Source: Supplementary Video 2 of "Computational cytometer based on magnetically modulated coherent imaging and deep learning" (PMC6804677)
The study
The authors build a low-cost lensless holographic imager to look for rare cells in blood. MCF7 human cancer cells spiked into whole blood are labelled with magnetic Dynabeads, magnetically enriched, suspended in viscous methyl cellulose in a capillary tube, and exposed to an alternating magnetic force while being filmed.

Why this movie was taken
Unbound beads and bead clusters are also present in the samples and respond to the magnets, so they could be mistaken for cells. Six objects are shown one after another, as titled: three bead-conjugated cancer cells, then three magnetic bead clusters; each clip plays twice and the clock restarts. Left panel: reconstructed amplitude (grey scale 0 to 1); right: phase (-1.5 to 1.5). No fluorescence is used. A red dotted circle marks the object; the surrounding grain is speckle. Two electromagnets on opposite sides of the tube are driven in opposite phase by a 1 Hz square wave. About 26.7 frames per second, 120 frames (about 4.5 s) per clip. Scale bar 20 µm.

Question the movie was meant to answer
How do bead-conjugated cells and bead clusters look and move under the alternating magnetic force, and do they differ?

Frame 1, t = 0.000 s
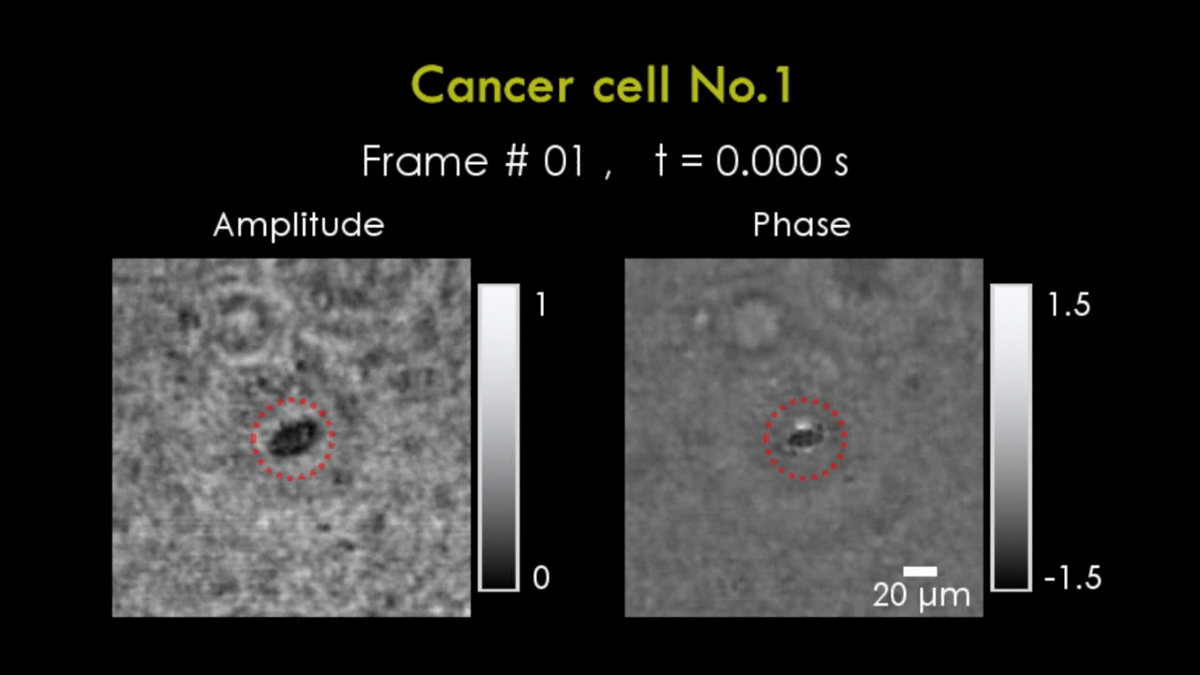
An MCF7 breast cancer cell carrying magnetic beads hangs in viscous methyl cellulose and is about to be pulled back and forth. MCF7 is an epithelial line, so the Dynabeads probably grip it through antibodies to a surface protein such as EpCAM. Each bead holds superparamagnetic iron oxide, which magnetises in a field and is drawn up its gradient, dragging the cell along. The cell should be a passive load, because crawling or reshaping is far too slow to matter within 4.5 s. At this scale inertia is negligible, so speed should follow magnetic force divided by viscous drag, and the 1 Hz alternation should make the cell reverse each half second. Bead number and placement set the pull and any torque, while the cell body adds drag and bulk. A bare cluster lacks that non-magnetic bulk, which is the difference being probed.

At the start, the complex is a compact oval about 30 by 18 µm, plausible for one cell plus attached beads. Its strong, uneven absorption probably comes from beads, since an unstained cell absorbs little. The bright phase patch beside the dark one may be cell body not covered by beads, but phase wrapping or defocus could also produce it. One frame cannot show motion.

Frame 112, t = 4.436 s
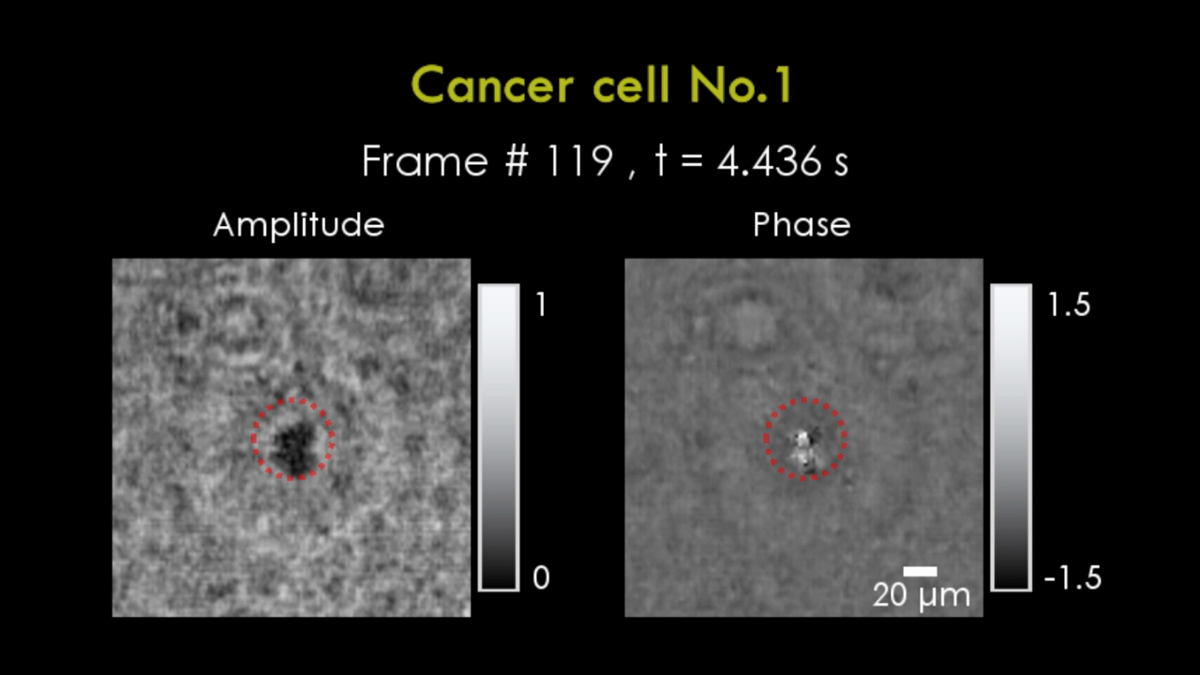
The bead-carrying cell swings round mostly within the image plane, then is pulled to and fro while creeping along one axis. Its long axis turns by about 30° in the first second and 50° by about 2.2 s, yet stays about 33-36 µm long, so rotation explains most of the new profile. The short axis widens from about 19 to 23 µm and the silhouette grows by about a sixth, so the complex probably also rolls a little as unevenly placed beads feel a magnetic torque; bead rearrangement or defocus could contribute.

The cell's centre zigzags once per second, as expected if each magnet pulls in turn: it advances about 2 µm, then falls back about 1 µm. These unequal strokes leave it 5-6 µm away by 4.44 s. Nearby features move by less than a micrometre and do not zigzag, which argues against bulk flow. One magnet may pull harder, or a slow drift may add to an equal oscillation. The phase has broken into bright and dark specks, probably wrapping in a thick, scattering bead-covered body, which weakens my earlier reading of the bright patch as exposed cell.

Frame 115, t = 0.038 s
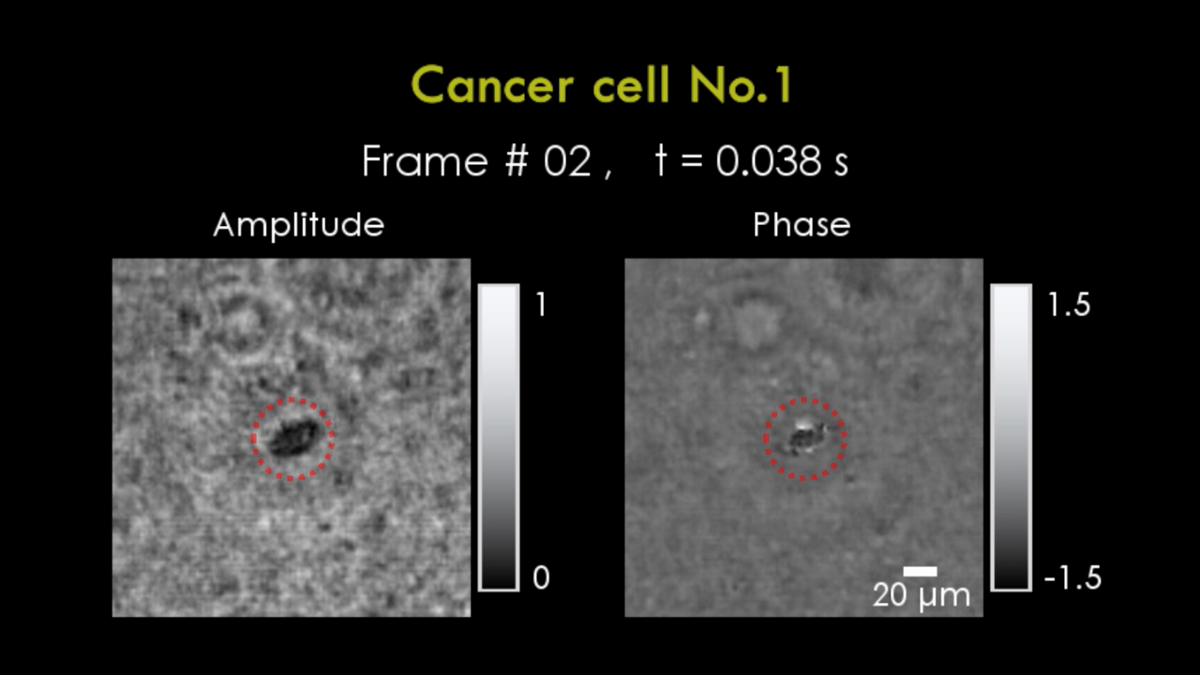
The bead-carrying cell has not folded back into its compact oval. The clock has returned to 0.038 s, so this is the same recording starting its second play, and the apparent recovery is not evidence of elastic recoil or magnetic reversal.

The restart does put the start and end of the run side by side. The complex begins as a tilted oval about 19 µm across its short axis and ends some 50° steeper, notched, about 23 µm across and 5-6 µm further along. Its length is the same and its silhouette only about a sixth larger, so a turn within the image plane explains most of the difference. A cell cannot grow even that much in 4.5 s, so a slight roll probably shows a somewhat wider face; loosening of the bead coat could look similar. The once-per-second zigzag is reversible, whereas the turn and the net creep are lasting. The faint, ring-like neighbour keeps its place but looks less crisp at the end, so a focus contribution remains possible.

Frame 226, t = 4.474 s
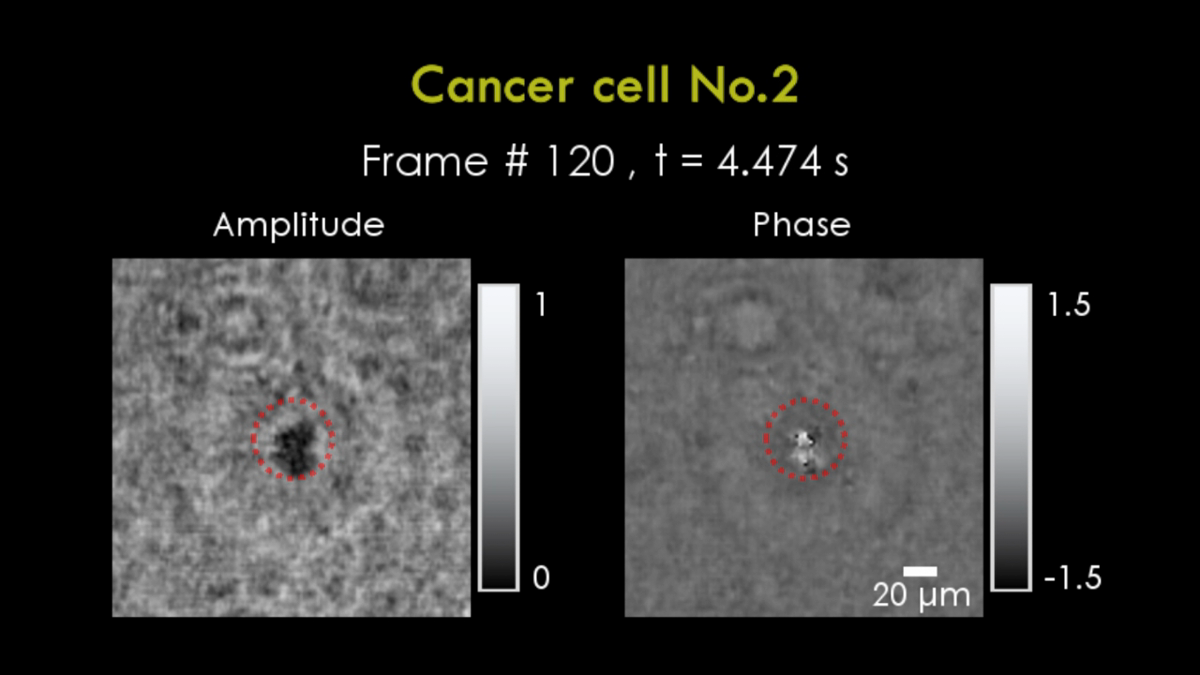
The bead-carrying cell turns early and then keeps its new heading while the magnets shuttle it along. Despite the "No.2" title, this is still cell No. 1 finishing its replay, because the same notched body and ring-like neighbour are present. The oval is already steeper and indented by 0.75 s and more upright by 1.47 s. It pauses until about 1.9 s, then takes a last turn of under 10° to its broad profile by 2.29 s.

After that the cell's outline changes little, but it rocks by about 3° and reverses its travel every half second, ending several micrometres from where it began. Its profiles at 0.04 and 3.05 s fall at almost the same point of the 1 Hz cycle yet differ greatly, so the turn is lasting and the rocking is added to it. Probably magnetic torque lines up the uneven bead coat: induced moments in superparamagnetic beads follow the field, so alignment can persist while the pull reverses. Bead rearrangement remains possible.

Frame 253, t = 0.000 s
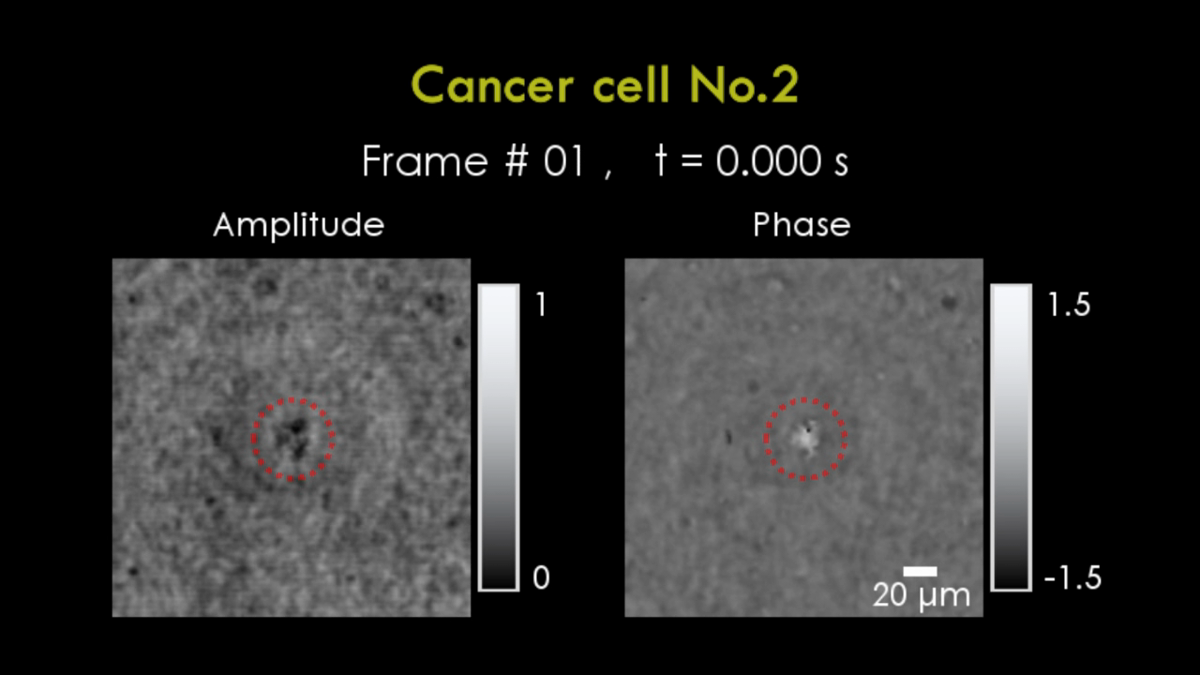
A second MCF7 cell now takes the place of the first, so the smaller, paler object is a different cell-bead complex rather than the first one shedding beads: the clock restarts and the surroundings differ entirely. This cell appears to carry a thinner, patchier bead coat. Absorption is confined to about three dark patches around a lighter gap, spanning roughly 19 by 25 µm, where the first cell ended as one broad absorbing mass. The phase shows a fairly continuous bright patch with only a small dark speck, as expected if light is delayed by a cell body only partly covered by beads, although beads delay light too.

With fewer beads, the magnetic pull should probably be weaker for the drag of a similar-sized cell, so sideways travel may be small. Uneven patches could still give torque and make the cell roll. This single moment shows neither.

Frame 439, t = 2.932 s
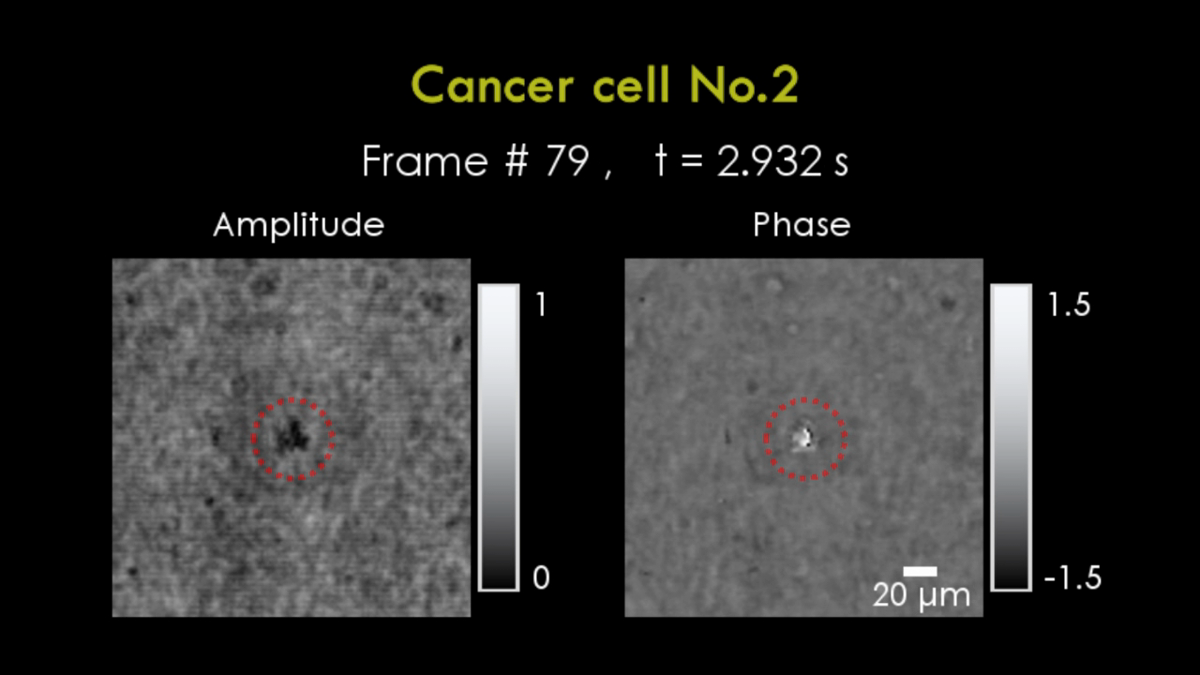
The second cell repeats the first cell's early reorientation but travels far less, and afterwards it rocks slightly with the magnets. The clip has restarted, so this is the same run replayed. By recording time, the lighter gap between the bead patches is already filling by 0.41 s, and by about 0.8 s the body is compact, darker and roughly triangular, about 20 µm across, which it remains. The poses at 0.00 and 2.93 s fall close together in the 1 Hz cycle yet differ, so this is a lasting change.

Magnetic torque probably rolls the cell until its uneven beads overlap along the light path, which would deepen absorption and break the phase into specks. Beads attracting one another across the surface, or the cell shifting in depth, could do the same, though steady neighbours argue against a field-wide focus change. Once settled, the cell's views one second apart match better than views half a second apart, which the surrounding medium does not show, so it still answers each magnet by less than half a micrometre or a slight tilt. My reading of a thin, patchy coat now looks weak, since that appearance depended on pose.

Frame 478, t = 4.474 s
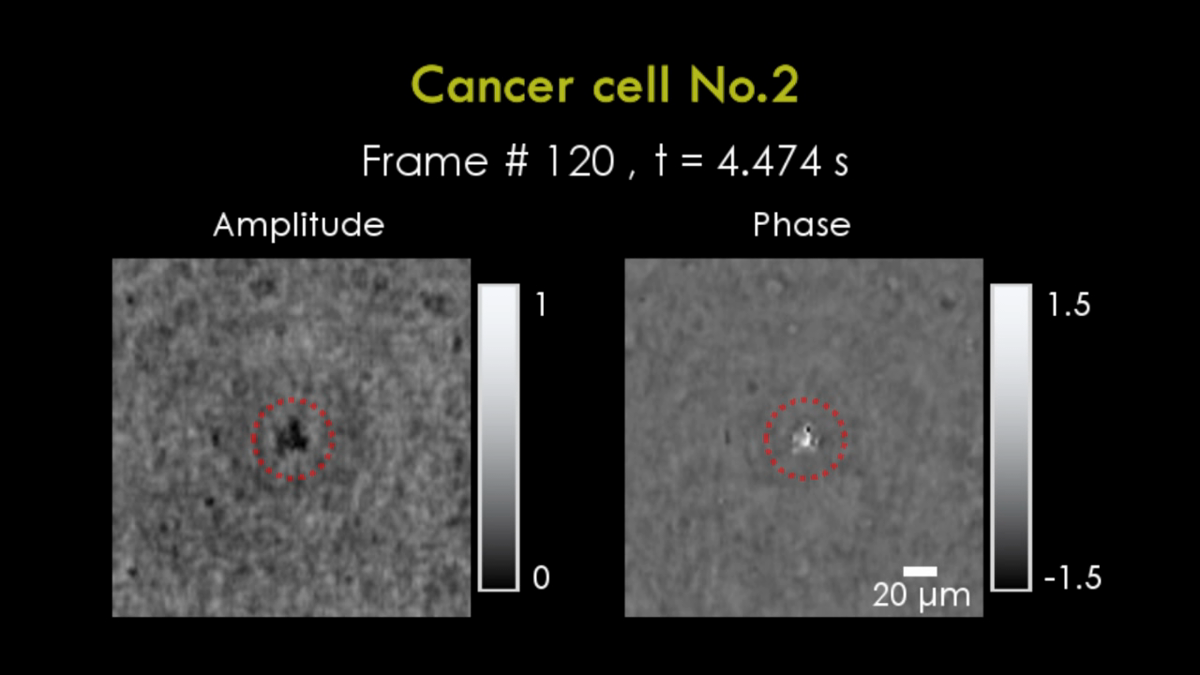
The second cell keeps the pose it reached earlier but rocks faintly in time with the magnets. It remains a dark, roughly triangular body about 20 µm across to the end of its replay, and its to-and-fro movement stays below about half a micrometre relative to its steady neighbours. The alternating pull therefore produces almost no travel in the image plane, probably because viscous drag limits the distance covered in each half second. Motion along the light path could still be missed.

The cell's absorbing outline and its phase specks both tend to recur after one second and to differ after half a second, so at least part of the speckling follows the field rather than random phase wrapping. A slight tilt of the whole cell, or beads shifting on its surface, could cause this. The held average pose fits a bead coat already near its preferred magnetic orientation, where little torque remains to turn the cell further. Beads that had packed together and stayed put would look the same.

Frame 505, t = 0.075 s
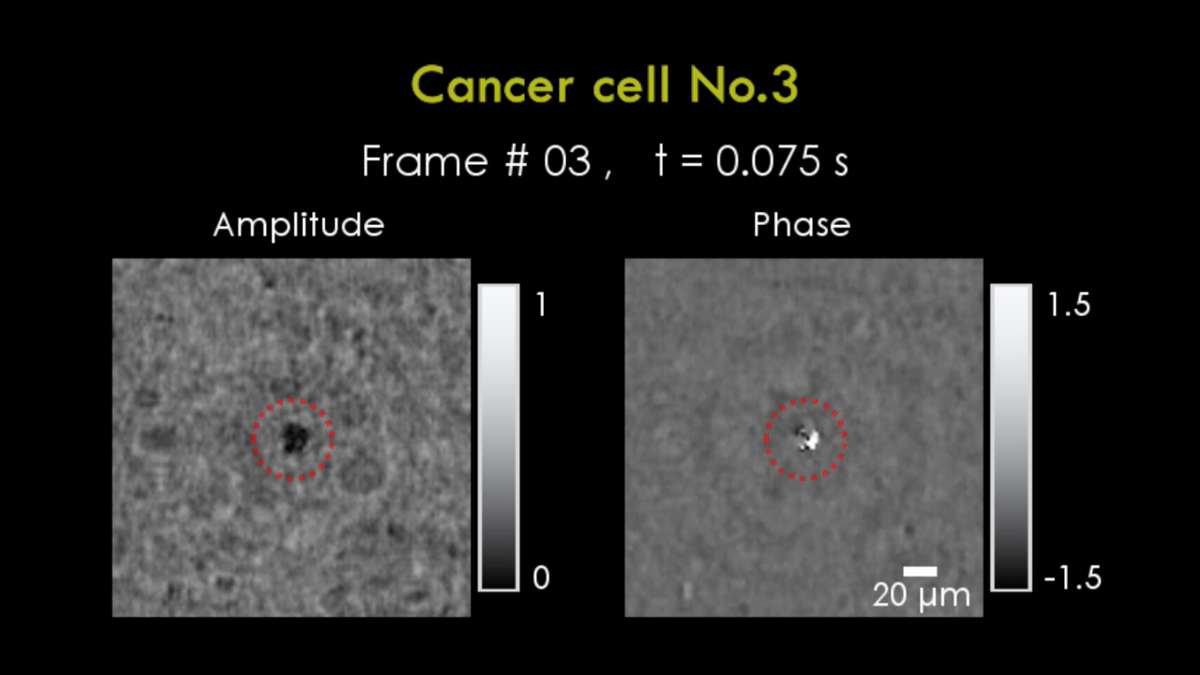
A third MCF7 cell now replaces the second, so the rounder shape belongs to a new complex and is not the triangular body tightening up; the clock has restarted and the neighbouring features are different. This cell appears more evenly coated. Its absorbing body is compact and knobbly, about 16 by 18 µm, with only small lighter gaps, and fits one suspended MCF7 cell under packed beads. The phase is lopsided, with a bright patch on one side and darker specks on the other. That could mean uneven bead cover, but wrapping in a scattering coat would also produce it.

An even coat would have a weaker preferred direction, so magnetic torque might turn this cell less than the other two. However, the second cell showed how far pose can disguise coverage, and this one may be seen end-on. A bare bead cluster could look much the same in a single view, which is why motion matters; 0.075 s into the clip, this cell's motion cannot yet be judged.

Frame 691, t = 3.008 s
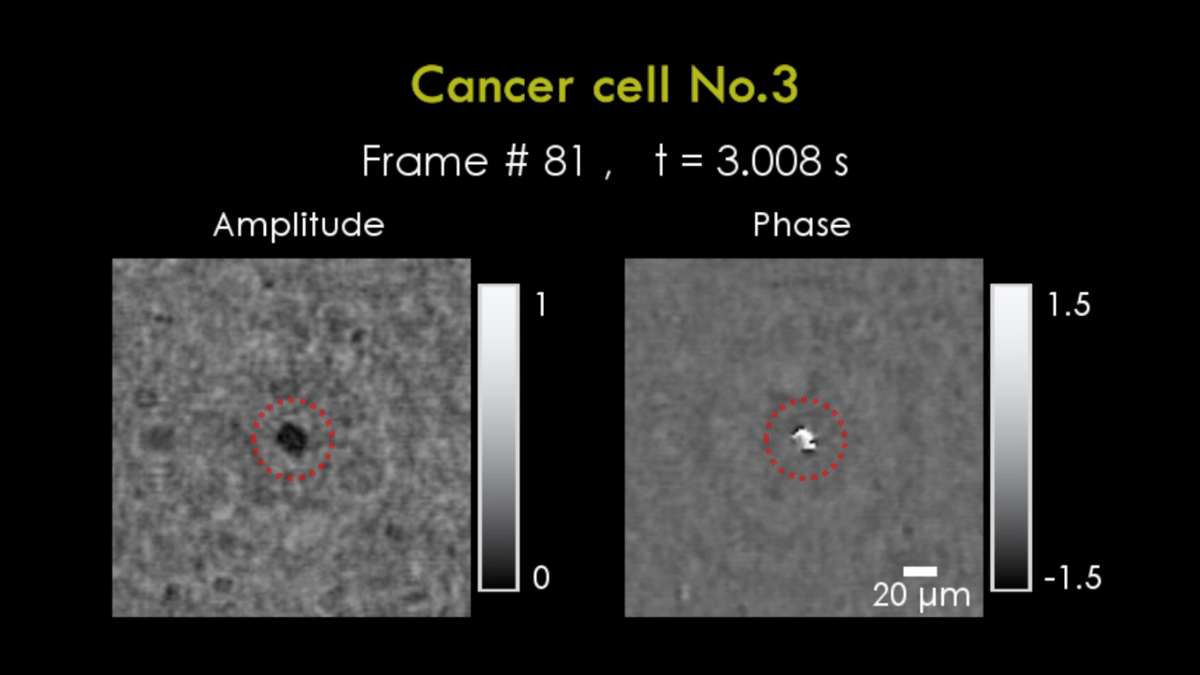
The third cell also reorients without travelling far, but its silhouette changes less than the first two did. The clip has restarted, so this is its second play. In recording order, the knobbly body at 0.08 s swings its slightly longer axis by about 40° and becomes smoother by about 1.3 s, then stays about 16 by 21 µm. Its centre shifts by only about 2 µm against steady neighbours. The poses at 0.08 and 3.01 s lie close together in the 1 Hz cycle yet differ, so this is a lasting turn.

The bright phase patch moves from one side to a diagonal across the body, consistent with uneven beads turning with the cell. A near-round outline makes its axis a weak guide, so some of the change may be rolling out of plane or bead packing. After the turn the cell also rocks: its views one second apart match better than those half a second apart, and its centre moves to and fro by about 0.4 µm. All three cells show one large early turn, with a smaller response to each magnet on top of it.

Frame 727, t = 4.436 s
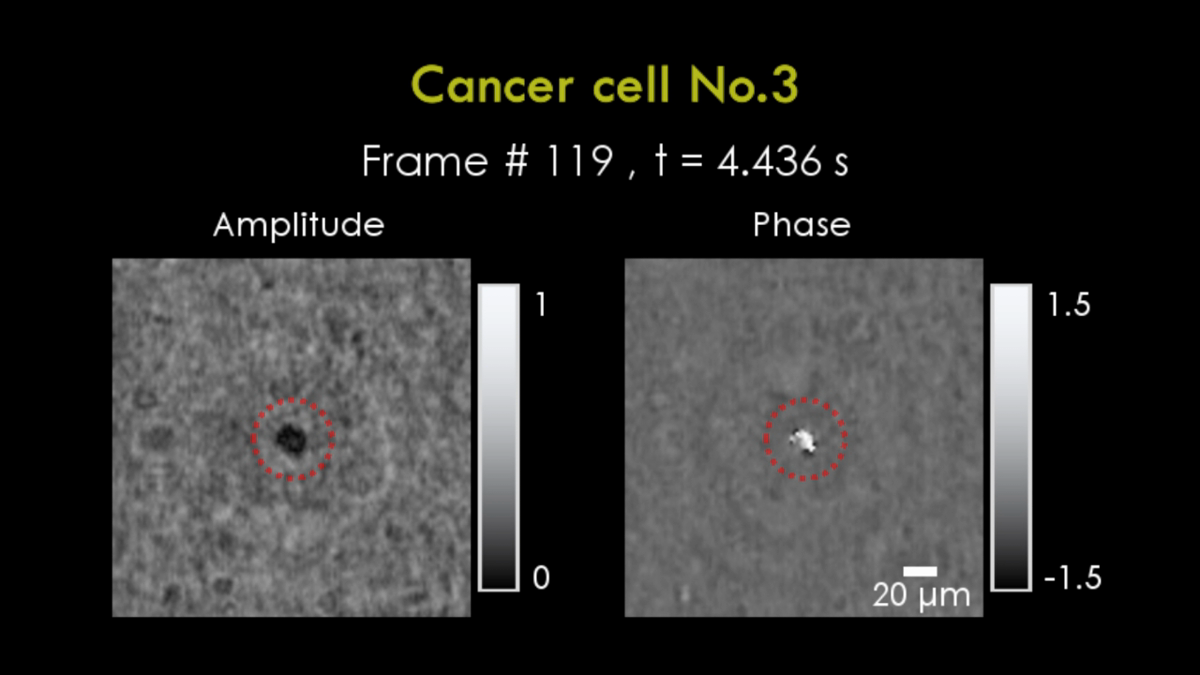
The third cell holds its pose to the end of the run while the magnets keep nudging it. Its absorbing body stays compact, about 16 by 21 µm, with no further large turn, and its centre ends within about a micrometre of where it was at 3.01 s. The cell's to-and-fro movement is only about 0.4 µm, so the alternating pull produces little travel in the image plane, probably because viscous drag limits each half-second stroke and opposite strokes largely cancel.

The bright phase patch keeps its diagonal lie, but its edges and dark specks rearrange. Over the settled part of the run, the cell's absorbing profile recurs at one second and differs at half a second, which ties at least part of this change to the magnets. The phase follows that rhythm more weakly, so wrapping in the scattering bead coat probably adds irregular flicker. Near-alignment of an uneven coat remains my best guess for the held pose; settled beads would look similar.

